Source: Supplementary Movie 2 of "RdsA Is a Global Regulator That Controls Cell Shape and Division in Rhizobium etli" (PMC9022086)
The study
The authors examine rdsA, an essential gene of the rod-shaped, nitrogen-fixing bacterium Rhizobium etli that encodes a predicted hybrid histidine kinase. In the conditional knockdown strain cKD24, rdsA is under a cumate-inducible promoter. They follow living wild-type and cKD24 cells by time-lapse.

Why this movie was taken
It is one of several time-lapse examples of individual cKD24 cells, whose progeny were tracked separately according to the starting shape of the mother cell. The time-lapse of cKD24 was done without cumate, so rdsA expression is low. Cells were grown in liquid PY medium for 9 h, then placed on a 1% agarose pad with MMY minimal medium at 30 °C. Single panel, greyscale DIC with a 100x objective; no fluorescent marker. One image every 10 min; the printed label gives the interval as 1:00 to 8:40 h, although 53 frames at 10 min would span about 8 h 40 min, so the exact start is unsure. No scale bar visible. The lower part of each frame is a fixed printed caption, not data.

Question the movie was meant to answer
Does this cell grow or divide during the recording, and if so when, from where on its surface, and with what shapes?

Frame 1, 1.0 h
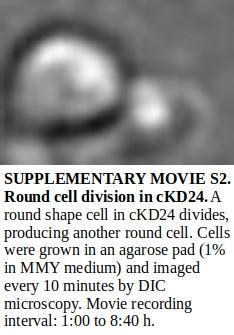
The subject is one Rhizobium etli cell running short of RdsA, a predicted hybrid histidine kinase that presumably senses a signal and passes phosphate to partner proteins. In related Rhizobiales, such as Agrobacterium, rods lack MreB and do not lengthen along their sides. They insert new peptidoglycan at one pole, the new one left by the last division, and then shift synthesis to mid-cell, where FtsZ directs constriction. Rod shape therefore depends on confining wall growth to a small zone. Without cumate, rdsA expression is low, and the movie asks whether a cell that has lost its shape can still grow and divide, and from which part of its surface.

The mother cell has already lost its rod form: it is a broad, rounded body with no distinguishable poles, as expected if wall growth was not kept polar during the earlier hours in liquid medium. Its uneven interior in DIC could reflect unequal thickness or partly separated cytoplasm, but one frame cannot tell. It still has a smooth, sharply bounded outline, so it has not lysed. A much smaller body lies against its flank, with a dark gap between them. This could be a bud, a separate small cell or shed material; whether it grows with the mother should help decide.

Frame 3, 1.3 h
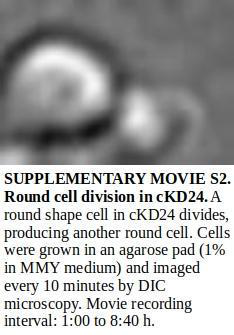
The mother cell neither grows measurably nor constricts over these 20 minutes. Its rounded outline keeps its size and shows no furrow or outgrowth, and the dark gap to the small body persists. That is a short time for a rhizobium, which typically needs a few hours to double even when healthy, so it does not show that growth has stopped. The intact boundary does mean the envelope is still holding turgor or is at least not rupturing.

Inside the mother, the contrast settles into a smoother crescent along one side around a dimmer centre, appearing only in the last 10 minutes. The cytoplasm may have rearranged, but the small body softens and lengthens slightly at the same moment, so a focus change is at least as likely. The two bodies also shift together, which fits drift of the field as well as physical attachment, so whether the small one is a bud remains open.

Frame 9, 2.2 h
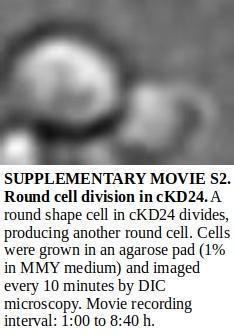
The mother cell rounds up over these 50 minutes without clearly enlarging or starting to divide. Its underside, flattened and slanting earlier, curves into a fuller arc, mostly by 1.7 h, while its width stays about the same. Turgor acting on a wall without localised growth would favour such rounding, probably with a little dispersed peptidoglycan insertion, but a focus change could produce part of it. No furrow persists, so there is no sign yet of a working FtsZ-driven constriction.

Inside the mother, dim patches change place and shape from frame to frame, so they do not show stable compartments or a septum.

The neighbouring body loses its bright spot and looks more even, with a pale rim on its far side. If that rim belongs to it, my earlier "much smaller" understated its size. It shows no convincing growth, and the gap to the mother persists. On the mother's other side, a body that was only a pale patch at the start becomes bright and compact and moves about a tenth of a mother's width closer. A dark gap separates it from the mother, so it is probably a neighbour shifting or tilting into focus, not a new bud.

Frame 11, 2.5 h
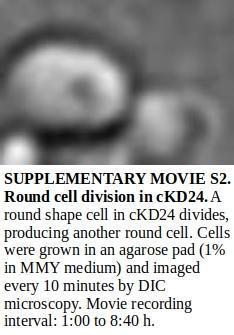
The mother cell becomes longer than wide, the first shape change that could be directional growth. Its long axis extends by roughly a tenth, about equally over the two intervals, while its depth changes little and its upper and lower sides flatten. The right-hand neighbour moves away from the compact body on the mother's other side, as if the lengthening cell were pushing it. That is not explained by uniform drift.

At about 5–6% per interval, the lengthening is close to the pace of the wild-type rod in the companion movie, so wall synthesis could account for it. Turgor reshaping a soft wall, slight rolling on the pad or a focus change may still contribute, and these two intervals cannot show which end grows. The fuller curve I noted at 2.2 h has not lasted, so rounding was not a steady trend.

The interior's dim patches gather into one compact spot near the end facing the neighbour. It could be locally thinner or less dense cytoplasm, but it does not span the cell like a septum, and no furrow is visible.

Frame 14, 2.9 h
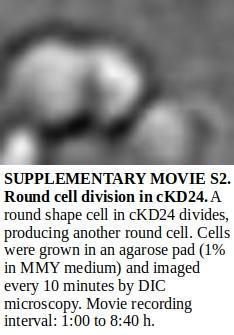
The mother cell begins to constrict, so despite low RdsA it can still choose a division plane across a body without rod form. The compact interior spot persists at 2.6 h, then gives way by 2.8 h to a band across the short axis. By 2.9 h the band meets a clear notch on the underside, opposite a shallower one above. Opposed notches that deepen over successive frames favour a real furrow over a focus change. The spot I set apart from a septum at 2.5 h probably lay at this emerging division site.

An FtsZ ring directing septal peptidoglycan synthesis probably drives the inward growth, with uneven progress or cell tilt explaining the unequal notches. The lobe facing the neighbour is smaller and extends by roughly a seventh of the cell's length, displacing the neighbour sideways, while the opposite end keeps its distance from the compact body there. The lengthening has therefore persisted and lies mainly toward the neighbour, although constriction also reshapes the lobes and the compact body may itself have moved. They remain joined, with no visible separation.

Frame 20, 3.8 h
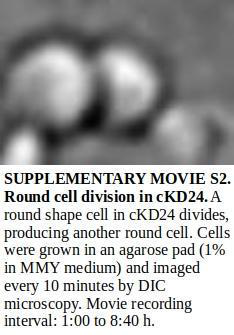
The mother cell carries its constriction almost through, splitting into two unequal, rounded compartments about an hour after the first notches. The furrow cuts in mainly from the underside, deepening most clearly between 3.1 and 3.4 h, while the upper notch sharpens more modestly. By 3.7–3.8 h a dark cleft spans most of the cell, with a faint pale bridge near the upper side. That progression confirms a real division. FtsZ-guided septal synthesis probably still works with little RdsA, even though rod shape is lost. The bridge may be uncut envelope or optical blur, so separation is unproven.

The larger compartment now bulges into the cleft, as a new pole would under turgor, whereas the smaller one keeps a flatter inner face. The smaller compartment also broadens along the division axis, and the neighbour ahead shifts farther than the one behind. Drift alone does not explain this, so some growth probably accompanies constriction, but it builds a rounded daughter rather than a rod.

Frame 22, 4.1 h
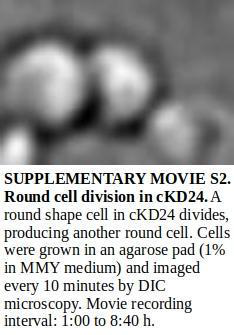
Division pauses at its last step. The two compartments stay side by side for these 20 minutes, and the cleft cuts no deeper. Its dark part stays widest at the underside, while the pale bridge near the upper side persists and, if anything, looks a little broader. If the bridge is real, the daughters still share some envelope. Finishing would require the last septal peptidoglycan to be cut and the outer membrane to close, steps that are often slower than the initial ingrowth. Optical blur between two touching, already separate cells would look similar, so I cannot say whether their cytoplasms are still connected.

The smaller compartment fills out slightly and its inner face looks less flat, as turgor would do to a newly built pole. The neighbours on either side of the pair also move a little farther apart despite a shared drift, which fits slow continued growth along the division axis. The changes are too small to locate new wall insertion, and neither compartment forms a rod-like extension.

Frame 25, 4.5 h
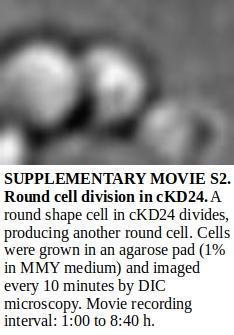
Division stays stalled at its last step, with neither separation nor a clear new phase of growth over these 20-odd minutes. The cleft remains widest and darkest at the underside, and the grey link near the upper side is neither cut nor widened. An arrest this steady would fit daughters held by a last strip of septal wall or outer membrane, whose hydrolysis and closure probably lag behind ingrowth. Finished cells simply pressed together would look the same.

The smaller daughter keeps nearly the same width and stays rounded. A dim patch becomes more distinct in its lower half, while the larger daughter's interior evens out. Neither change forms a septum, so cytoplasmic rearrangement or a slight focus shift is likelier than another division.

The flanking neighbours no longer move apart; the one beside the smaller daughter sits slightly closer. That weakens my 4.1 h inference of continuing growth along the division axis. The larger daughter's outer end is now cut off by the field edge, so growth there cannot be judged.

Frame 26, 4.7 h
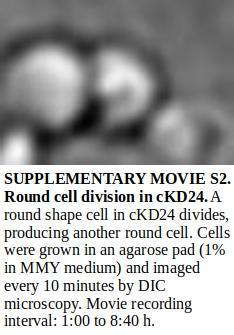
The two daughters remain paired at the last step of division, while the smaller one's interior changes most. Its dim patch shifts to mid-cell and now opens toward the cleft, leaving the denser-looking material as a hook around the upper and outer sides. This could be local thinning of the cytoplasm, a storage inclusion such as polyhydroxybutyrate (known in rhizobia), or an uneven new pole settling under turgor. It does not cross the cell, and no notch marks the outer surface, so it is not evidence of a second septum. A small tilt or focus change could also produce it within 10 minutes.

The link near the upper side looks slightly darker and more sharply bounded on the smaller daughter's side, hinting that the remaining envelope is being cleaved, but one frame cannot show separation. Both daughters and their neighbours shift together, mostly by drift, and neither daughter clearly enlarges or extends a rod-like pole.

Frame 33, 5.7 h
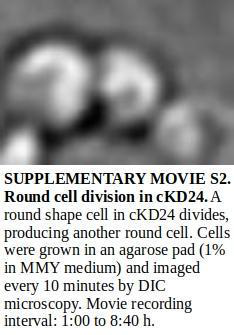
The two daughters stay paired for another hour without clear enlargement, while the larger one reorganises internally. Its fairly even contents become a dense-looking arch along the upper side and new pole, around a dimmer region that opens away from the cleft. The change appears between 5.1 and 5.4 h and lasts to 5.7 h, so it is more than one-frame flicker. A less dense zone, perhaps the nucleoid or an unevenly filled cytoplasm, could explain it, but so could a slow tilt or focus shift. No notch accompanies it, so it does not mark a second division.

The smaller daughter keeps its dim patch throughout, which favours a real internal feature over the brief focus change I considered at 4.7 h. Its hour without furrowing also shows that such a patch need not foretell constriction.

The link near the upper side darkens around 5.1 h but is grey again by 5.7 h, so my hint of cleavage gains no support. The daughters and flanking neighbours shift together, as drift would move them, and both daughters remain rounded.

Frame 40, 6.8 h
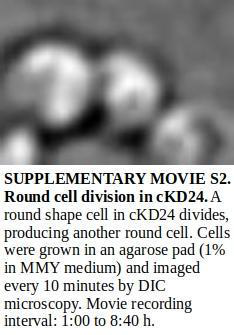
The larger daughter probably grows slowly over this hour, while the smaller one does not and neither starts another division. The larger daughter becomes about 5% longer along the division axis and slightly deeper, with its outer end just within view, whereas the smaller one keeps its size. The gain is modest and the outer end is dim, so focus could add to it, but it builds over several frames. It shows that the cell is probably still active and inserting wall without forming a rod. The rate is well below that of the wild-type rod in the companion movie; low RdsA may be limiting, though poor adaptation to the pad could also slow growth.

About three hours after the furrow had cut most of the way through, the link near the upper side varies between lighter and darker grey but stays paler than the surroundings, so complete separation remains unproven.

The larger daughter keeps its dense-looking arch, now for well over an hour, which favours stable internal organisation or a fixed tilt over brief focus drift. The smaller daughter's dim patch is briefly enclosed at 5.9 h and fainter by 6.8 h, but stays in its lower half, without a furrow. The outer neighbour looks slightly broader and closer to the smaller daughter; it may be growing or settling into focus.

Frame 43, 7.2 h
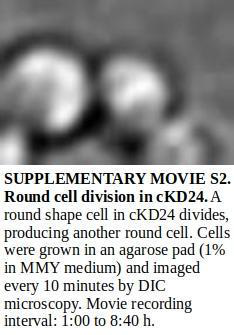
The two daughters probably part in this interval, about three and a half hours after the furrow cut most of the way through. The cleft's dark upper notch deepens progressively from 6.9 h, and the pale link, which has varied but stayed paler than the surroundings since the furrow formed, fades by 7.0 h and is darker than them at every depth by 7.2 h. That is a larger drop than any earlier fluctuation, and the wild-type sisters in the companion movie lose their link in the same way when they part. It fits hydrolysis of the last septal peptidoglycan and closure of the outer membrane, although a thin strip of envelope could escape DIC and one dark frame could still be a focus change.

The smaller daughter moves away from its sister toward the neighbour ahead, mostly in the last 10 minutes, while the larger one shifts the other way, so a gap opens between their bodies. The smaller daughter broadens only slightly, which suits rounding or rolling as it comes loose better than growth. Its dim patch merges with a grey lower margin beneath a slanting dense-looking band, again without a furrow. The larger daughter keeps its arch and rounded new pole, and neither daughter forms a rod-like extension.

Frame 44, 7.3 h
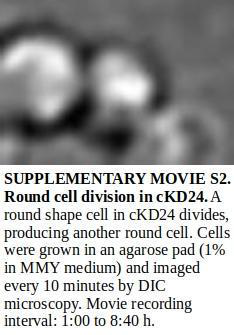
The crowd around the daughters rearranges: the compact neighbour beside the larger daughter, present since the start, leaves its place. It is bright at 7.2 h and almost gone at 7.3 h, a loss only partly explained by the field shift that carries the daughters and the remaining neighbour together. It may have detached, been pushed away as the pair loosened, or moved out of focus. The larger daughter's outer part at once looks deeper, perhaps by relaxing into the vacated space, but removal of the neighbour's dark fringe would have the same effect, so this is not evidence of growth.

The daughters move a little closer again. The grey at mid-depth is paler than at 7.2 h but no brighter than the surroundings, so the earlier pale link has not returned. They may be finished cells pressed together, or a thin strip of envelope may still hold them.

Both interiors change at once. The larger daughter's arch weakens along the new pole, leaving a dense-looking upper band and a fainter lower spot, while the smaller daughter's slanting band gathers into a compact patch near its outer side. A mechanical shift, tilt or focus change is likelier than two coincident cytoplasmic rearrangements. No new furrow or rod-like pole appears.

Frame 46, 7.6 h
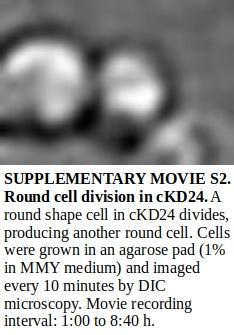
The two daughters stay close but show no renewed link. Over these 20 minutes the dark notch above mid-depth deepens, while the grey strip itself remains about as bright as the surroundings, darkening at 7.5 h and recovering by 7.6 h. The pale bridge that joined them until 6.9 h has therefore stayed absent in every frame since 7.2 h. That supports completed septal cleavage, though a thin connection below DIC's resolution is not excluded.

The smaller daughter's dense-looking patch spreads steadily from its outer side into a band across its lower half. By 7.6 h a faint dim line sets this band off from a paler upper part. The line lies roughly along the old division axis, but it is new and shallow and has no opposed notches, so uneven cytoplasm or tilt is likelier than a second septum.

The larger daughter regains a firmer arch along its upper side and new pole, so its weakening at 7.3 h was probably optical. The compact neighbour does not come back, although the field shifts far enough to show its former place, so it has really left. The larger daughter's outer part stays deeper than before that departure, but its end is cut off by the field edge, so growth there cannot be judged.

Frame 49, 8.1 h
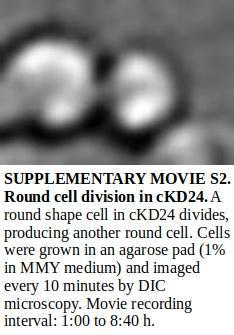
The two daughters draw apart: the gap between their bodies nearly doubles over this half hour, widening at most steps. The notch above mid-depth lengthens and darkens, mainly in the last 10 minutes, and the grey strip between the upper and lower clefts becomes slightly darker than the surroundings. A real join should not widen so smoothly while dimming, so complete separation is now likely, more than four hours after the furrow cut most of the way through; a thin stretched strip of envelope remains possible.

The smaller daughter becomes taller along the cleft and slightly narrower along the division axis, gradually up to 8.1 h, so it is changing shape without extending a pole toward its neighbour. Dense-looking material now occupies the grey lower margin present at 7.6 h, which was therefore probably part of the cell already. Cytoplasm shifting within it, or a slight roll as it comes free, could explain much of the change, and any wall growth must be modest.

The dim line in this daughter becomes a short slanting patch at 7.8 h, then fades. By 8.1 h it opens only toward the cleft, while the outer side is continuous and unnotched, weakening the case for a second septum. The larger daughter keeps its arch and rounded new pole.

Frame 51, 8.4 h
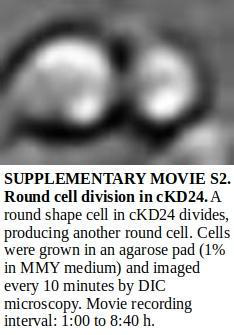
The smaller daughter gains a faint pale body beside its upper shoulder, next to the mouth of the cleft. It is barely visible at 8.2 h and clearer at 8.4 h, where it arches over the cleft toward this daughter. It could be a nascent outgrowth, because a round cKD24 cell in a companion movie puts out branches from small bright spots; but an out-of-focus cell or shed material moving in would look the same, and two frames cannot decide.

The daughters part a little further. The gap between their bodies widens, most clearly at and below mid-depth in the last 10 minutes, as the smaller daughter shifts slightly more than its sister. The grey strip between them stays darker than the surroundings, which fits separated cells. The smaller daughter keeps the height and width it had at 8.1 h.

Drift brings more of the larger daughter's outer end into view. It appears dim and tapered, so my "rounded" is secure only for its new-pole side. The taper could be a directional extension, a tilted end or the field edge cutting the cell; growth cannot be inferred, because this end has been out of view since about 7.0 h.

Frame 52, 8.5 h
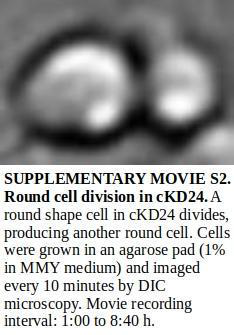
The pale body at the smaller daughter's upper shoulder becomes brighter and larger and now runs into this daughter's outline. Three frames of steady strengthening argue against a flicker. Contact makes an outgrowth from the small daughter possible, perhaps a misplaced growth zone, but it lacks a sharp boundary and may be a separate cell or debris coming toward focus.

The daughters hold the separation of 8.4 h. The gap between their bodies stays about as wide, and the grey strip at mid-depth, between the dark upper notch and the lower cleft, is darker than before. They are probably separate cells lying side by side, and their nearly equal shift fits drift.

That drift brings the larger daughter's outer end into view. It is a broad, blunt end that slopes in on the underside, within a continuous outline, making the cell egg-shaped. The taper at 8.4 h was therefore mostly this end cut off by the field edge, not evidence of a polar extension.

The smaller daughter's own body keeps its size and rounded form. Its dense-looking lower patch lies flatter beneath a dimmer upper part, but no opposed notches appear, so a slight roll or cytoplasmic rearrangement is likelier than a new septum.

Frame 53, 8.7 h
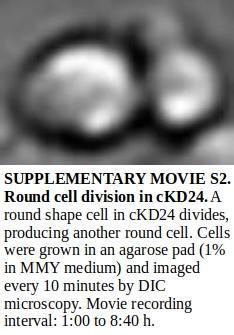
The recording ends with the daughters probably separate and with a possible outgrowth on the smaller one. The pale body at its upper shoulder is now compact, about a third as wide as the daughter, and continuous with its outline, with a dark fringe on the side facing the cleft. It may be the start of a branch or bud, but the movie ends before it shows growth, and a neighbouring cell or debris in partial focus is not excluded.

At mid-depth the larger daughter's new pole bulges slightly toward its sister, as turgor would push a finished pole, yet the gap stays as wide as at 8.5 h and darker than the surroundings throughout.

The larger daughter's outer end is now fully in view, closed by a continuous rounded boundary, so the egg shape I described at 8.5 h was partly the field edge or a tilt. Its lower dense-looking spot fades and stretches while the smaller daughter's stays compact, with no new furrow in either.

Over the whole movie, this rounded cell lengthened, constricted from about 2.9 h and produced two unequal, rounded daughters that together span nearly twice the mother's original length. Division machinery therefore still worked with low RdsA, but neither daughter recovered rod form or clearly divided again. Without a wall-growth label, the site of new peptidoglycan insertion remains unknown.

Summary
In related Rhizobiales, a rod keeps its shape by confining wall synthesis to one pole and then to an FtsZ-directed division site. Other work finds that lowering rdsA makes many R. etli cells round (PMC12236228). This RdsA-depleted mother cell starts rounded, so that confinement has probably been lost. It changes little until about 2.2 h, lengthens to 2.9 h at about 5% per interval, close to the wild-type rod in the companion movie, and by then has opposed notches. The furrow deepens mainly from the underside and by 3.7–3.8 h separates two unequal, rounded compartments almost completely. A link paler than the surroundings persists until 6.9 h. It then disappears by 7.2 h and does not return, while the gap between the daughters widens from 7.6 h.

Growth is slow but real. The larger daughter enlarges modestly between about 5.4 and 6.9 h and, fully in view at 8.7 h, is about as large as the mother was at 1.0 h, with the smaller daughter in addition. Its outer end was cut off by the field edge from about 7.0 to 8.2 h, and the compact neighbour beside it left at 7.2–7.3 h, so later gain there is hard to judge. Neither daughter becomes rod-shaped, clearly divides again or lyses. From 8.2 h a pale body strengthens at the smaller daughter's upper shoulder.

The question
The movie largely answers this. The cell divides: constriction starts at about 2.8–2.9 h, is nearly complete by 3.8 h, and the daughters probably separate at 7.0–7.2 h. The result is one large and one small rounded daughter. A thin remaining strip of envelope cannot be excluded in DIC.

Growth is supported by comparing 1.0 h with 8.7 h: the pair spans nearly twice the mother's original length, including the gap between them, and about half again its outlined area. Rolling, flattening or focus could account for some of this, but probably not all.

Where the surface grows remains unresolved. Early lengthening extended mainly toward the flanking neighbour, while the opposite end kept its place beside the compact body, but no marker shows wall insertion.

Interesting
First, the larger daughter regains roughly the mother's size while the smaller one stays small, which resembles budding. Unequal placement of the division site in a cell without clear poles could also explain it; in Agrobacterium, losing MinE or the whole Min system misplaces constrictions (PMC5900048). I am moderately sure of the asymmetry but unsure of the mechanism. Pulsed fluorescent D-amino acids, with both ends kept in view, would locate growth.

Second, the daughters stay linked for about three hours after nearly complete constriction, longer than the wild-type companion cell needs to lengthen and divide (within 2 h 20 min). Septal hydrolysis or outer-membrane closure may be slow, or finished cells may be pressed together by their neighbours until the crowd loosens. The delay is clear, the cause is not. Photobleaching cytoplasmic GFP would test continuity, a membrane dye would show closure, and restored cumate would show whether RdsA matters.

Third, the pale body on the smaller daughter (8.2–8.7 h) may be a misplaced growth zone, because another round cKD24 cell in a companion movie puts out branches. It may equally be a cell or debris coming into focus, and my confidence is low. A longer recording with focus steps would decide.

